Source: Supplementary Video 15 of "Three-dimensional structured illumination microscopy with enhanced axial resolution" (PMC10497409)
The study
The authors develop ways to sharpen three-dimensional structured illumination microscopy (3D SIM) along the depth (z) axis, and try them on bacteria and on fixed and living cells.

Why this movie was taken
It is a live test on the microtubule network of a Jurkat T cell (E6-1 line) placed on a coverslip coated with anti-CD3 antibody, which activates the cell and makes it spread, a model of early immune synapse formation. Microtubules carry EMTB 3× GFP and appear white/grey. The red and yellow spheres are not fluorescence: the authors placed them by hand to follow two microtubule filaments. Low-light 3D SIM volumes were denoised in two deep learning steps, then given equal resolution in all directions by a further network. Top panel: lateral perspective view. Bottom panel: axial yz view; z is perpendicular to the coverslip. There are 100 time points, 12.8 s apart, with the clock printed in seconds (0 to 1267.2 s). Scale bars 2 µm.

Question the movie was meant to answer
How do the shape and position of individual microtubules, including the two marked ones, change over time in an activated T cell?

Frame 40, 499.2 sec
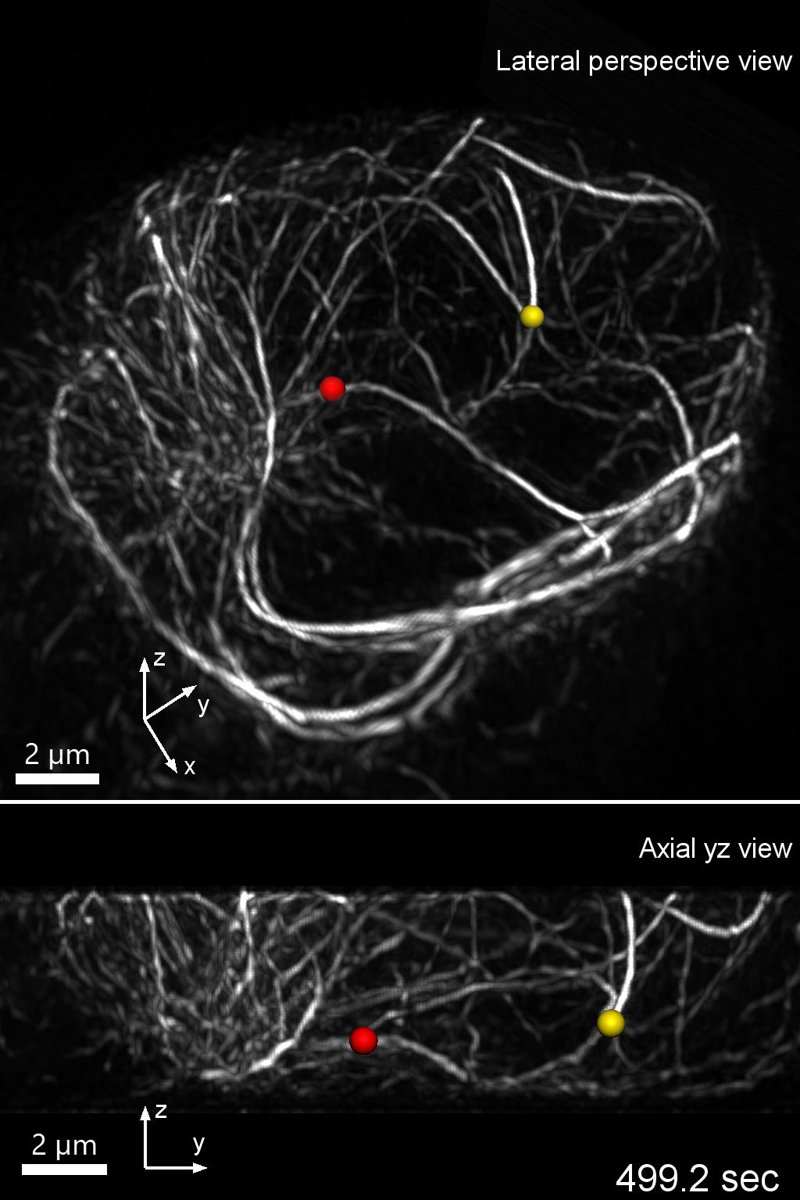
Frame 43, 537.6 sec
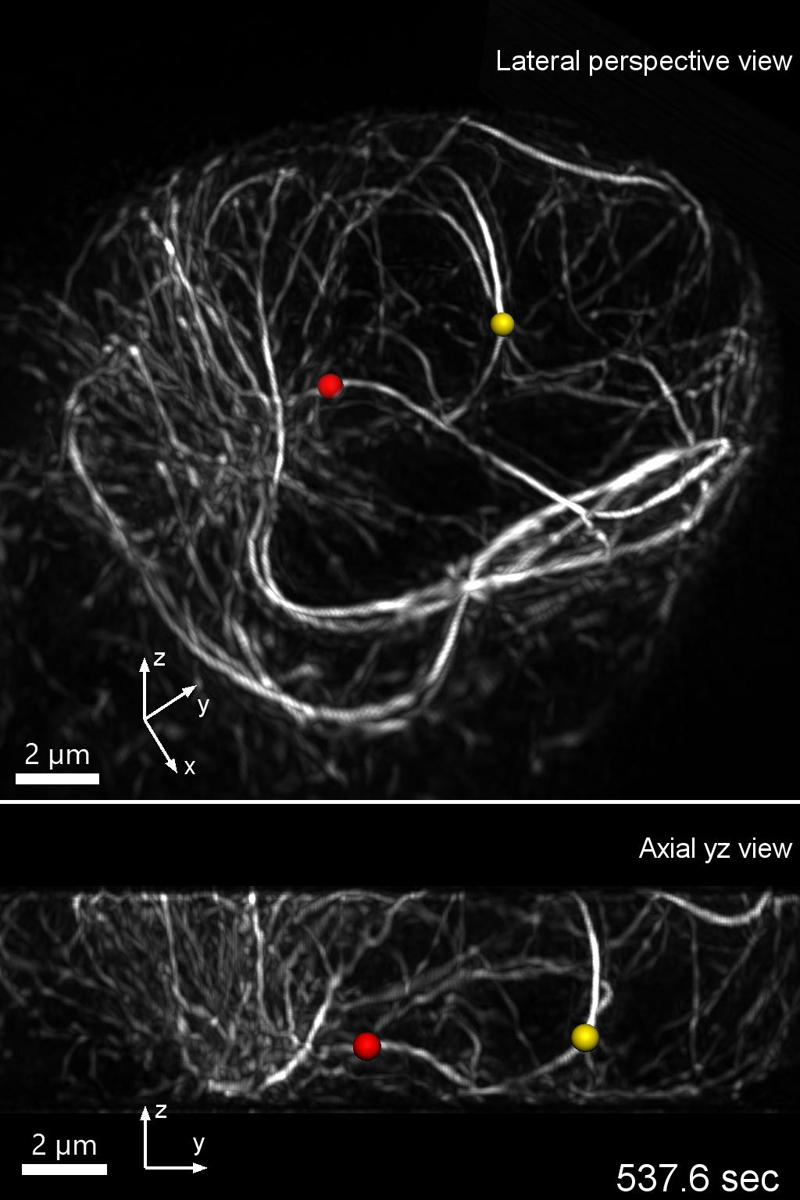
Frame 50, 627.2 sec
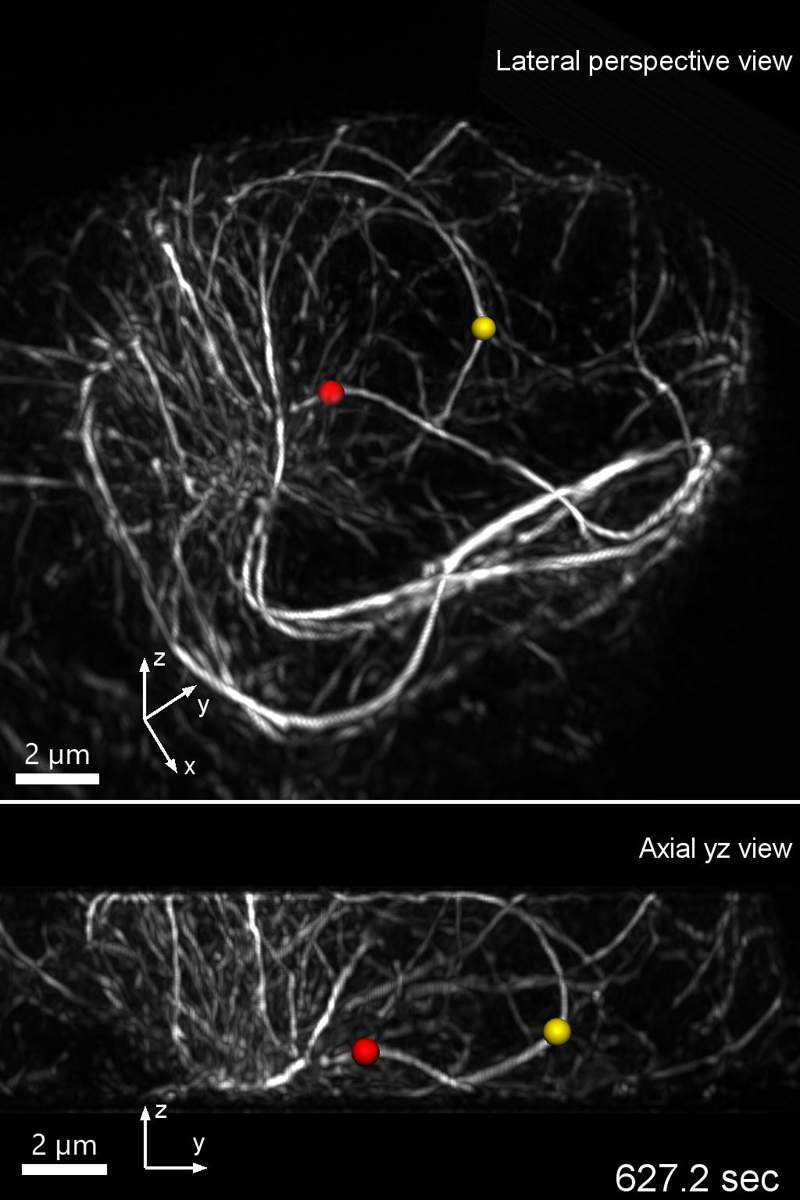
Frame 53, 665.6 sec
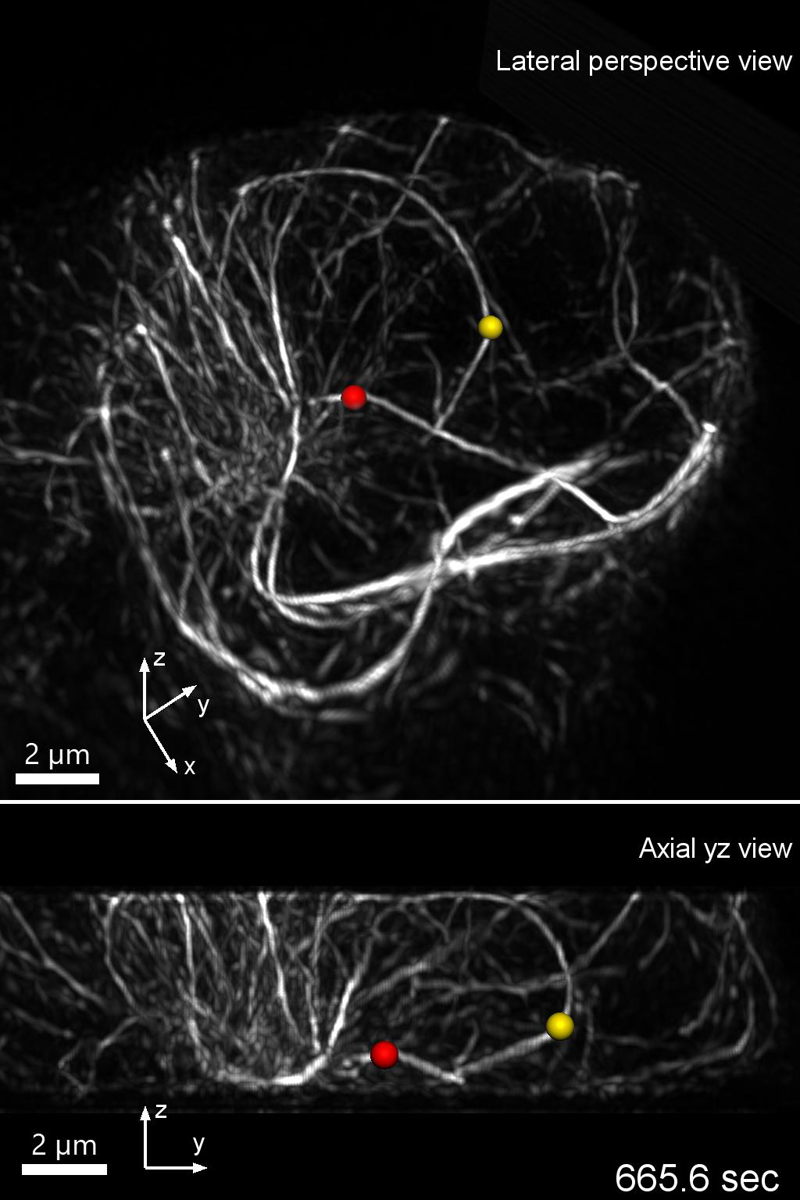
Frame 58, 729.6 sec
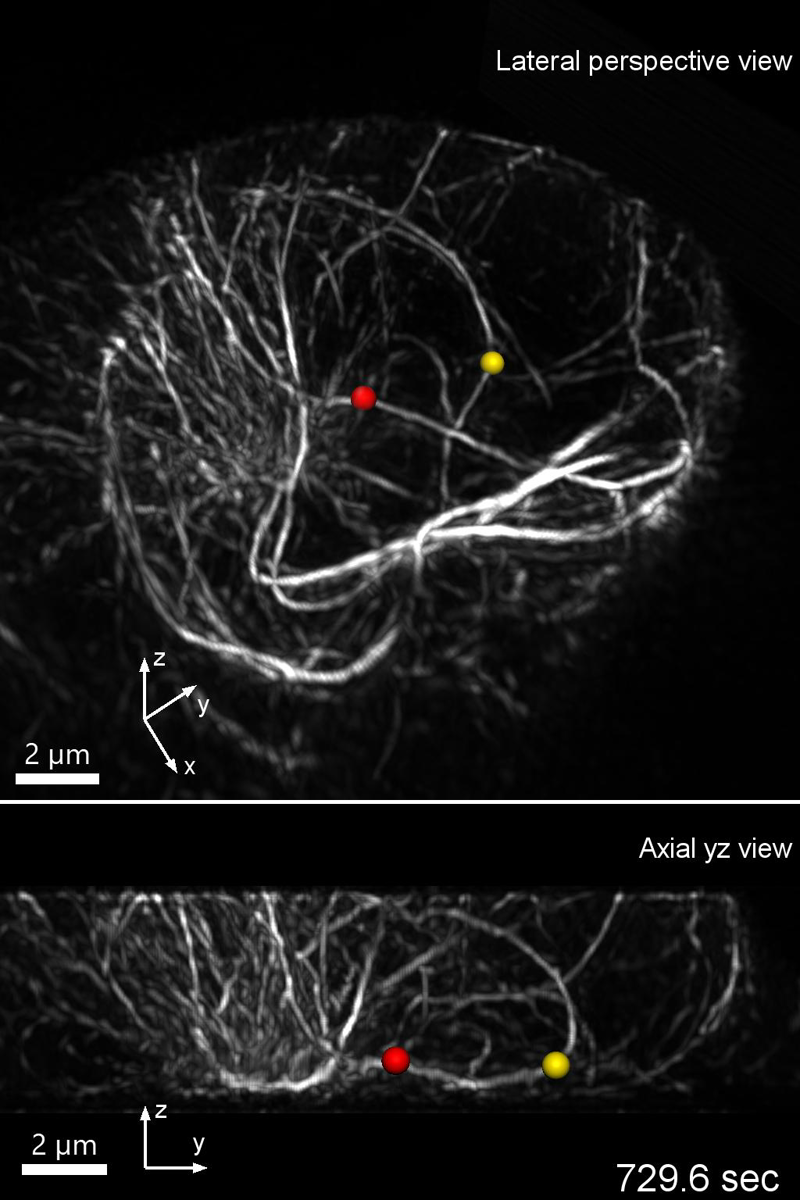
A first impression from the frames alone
Fine microtubules still occupy the periphery after the thick arcs move inward, so the cell edge may not be what retracted. Frames: from about frame 46 the thick outer arc folds inward, yet dim thin filaments remain in the zone it left and extend beyond it. They are clear around frames 49-51, 62-71 and 83-100. Inference: if the membrane had simply retracted and pushed the bundle, that zone should empty. Instead a bundled population seems to be swept inward inside a footprint that stays wide, while fine filaments stay or grow into it. This weakens the notes' repeated 'edge retraction' reading and favours forces acting selectively on bundles, such as cortical dynein or drag from centripetal actin flow. Neither membrane nor actin is labelled.

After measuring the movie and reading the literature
Microtubule arcs shift before outer zone shrinks
In the one T cell that shows it, thick microtubule bundles on one side shifted inward in the image by about 2 µm while the outer zone of fine microtubules and faint glow stayed roughly where it was, and that zone then drew back by about 2 µm too; whether the bundles moved sideways or partly upward is not settled.

What cannot be shown comes first. No membrane or actin label exists, so the cell edge is inferred from filaments and a faint glow. The thick arc's true 3D path was not recovered, and a rough triangulation pointed to upward movement. The one other cell does not repeat the sequence (0 of 1).

Within these limits, the reader's pattern is partly there. In one cell, along 14 rays to the near margin, the thick arc shifted inward in all 14, from 4.27 to 2.17 µm, between frames 37-42 and 62-71. The glow edge at level 7 retreated more than 0.5 µm in none; at the fainter level 4 it did so in 2, though it drifted in slightly in all. The outermost filaments went outward in 9 and inward in 2. The second camera angle gives an outer zone that stays flat or slips slightly in while the arc shifts. The fair reading is that the outer zone held, not that it advanced.

It did not stay wide. After frame 67 the glow retreated in 14 of 14 rays and filaments in 13, by about 2 µm, alongside the arc. The word 'remain' is also loose: beyond the arc it looks almost dark early on and strands appear later, yet the measured gap was already about 2 µm in frames 1-5 and shrank before reopening. Individual strands do reach outward from beneath the arc, which argues against noise.

Several results go against a clean separation. Arc and glow fluctuate together in frames 37-68 (correlation 0.68 on smoothed traces), the right-hand sector moves inward as a whole, and a glow threshold scaled to local brightness disagrees, though its reference was very low.

Thus simple edge retraction poorly explains the first stage at this margin and may well explain part of the second. The ordinary account is a spreading cell whose contact zone is filled by dynamic microtubules while older bundles fold with the network, whose organising centre moves down and in. Selective pulling by dynein or actin flow is untested, and upward motion of the arc could produce part of the shift.

The paper pictures the strands in Fig. 6b and 6g1 without discussing them; Supplementary Fig. 20 shows only buckling in another cell. Microtubules reaching and buckling at the Jurkat edge are known (PMC7817182). What is left is a time order in one cell. The calibrated volume, plus an outline of the contact, would settle it.

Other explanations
1. Arc rises in z, so its inward shift is partly projection. Not excluded and raised after checking: a rough hand-read triangulation of the bundle's left hairpin (frames 46 to 83, both views) fits best with mostly upward displacement (dx -0.07, dy 0.32, dz 0.93 arrow lengths; residuals up to 9 px). It rests on read-off axes and one feature not proven to be the same point. Against: MTOC goes down and the lowest bright axial signal falls from 1.1 to 0.3 µm, but the axial slab may miss the arc. About 30% as a major contributor.
2. Edge retraction throughout. Against: 0 of 14 rays show haze 7 retreating over 0.5 µm in stage one. For: arc-haze correlation, slight inward drift at haze 4, right sector moves inward as a whole. It probably contributes to stage two. About 10% for stage one.
3. Force selective for bundles (dynein, actin-flow drag). Untested; one label only. About 15-20%.
4. Denoising or SIM artefact. Against: coherent strands, decaying texture, second view. Both views share one reconstruction, and raw data for this zone are not shown. About 5-8%.
5. Neighbouring cell. Strands emerge from under this cell's arc; a few lower-left strands untraced. About 5%.
6. Bleaching or scaling. Mean nearly constant; about 5%.
Rivals are not mutually exclusive.

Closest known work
Nearest opened: PMC7817182 (Hooikaas et al., eLife 2020; passages). Jurkat on anti-CD3: microtubules reach the periphery, pause (44.2%) or buckle with the shaft pushed back (40.9%); circular peripheral bundles mainly in KIF21B knockouts. Same: fine microtubules at the edge, buckling. Left as new: only the time order, arc displaced before the outer zone withdraws, in 1 cell.
PMC8966475 (opened): CTLs on anti-CD3 glass, actin flow and EB3 growth; no bundle-versus-edge comparison.
PMC4312978 and PMC7900162 (reviews, opened): microtubule anchoring at the pSMAC and sliding; retrograde flow acting on lamella microtubules, citing Waterman-Storer and Salmon 1997, which was not opened.
PMC2586653 (opened): centrosome position after taxol; different question.
Three title searches for specific T cell papers did not return them, so the literature check is limited.

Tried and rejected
First ray sector (30-100 degrees) included rays cut by the view; replaced. First Video 14 measurement hit overlay graphics; redone. Back-rim drift test saturated at the crop edge; right rim falls from column 792 to 740, so the outline shrank or shifted on that side. Relative-haze threshold disagrees in stage one, 9.15 to 6.73 µm inward, but its reference is very low then (6.6 vs 28.6), so I set it aside; stage two also inward (5.08). First Video 16 measurement included repeated frames; redone. Triangulation of the arc was crude and pointed upward. Nominal µm of Videos 14 and 15 should not be compared: the two perspectives need not share a scale.

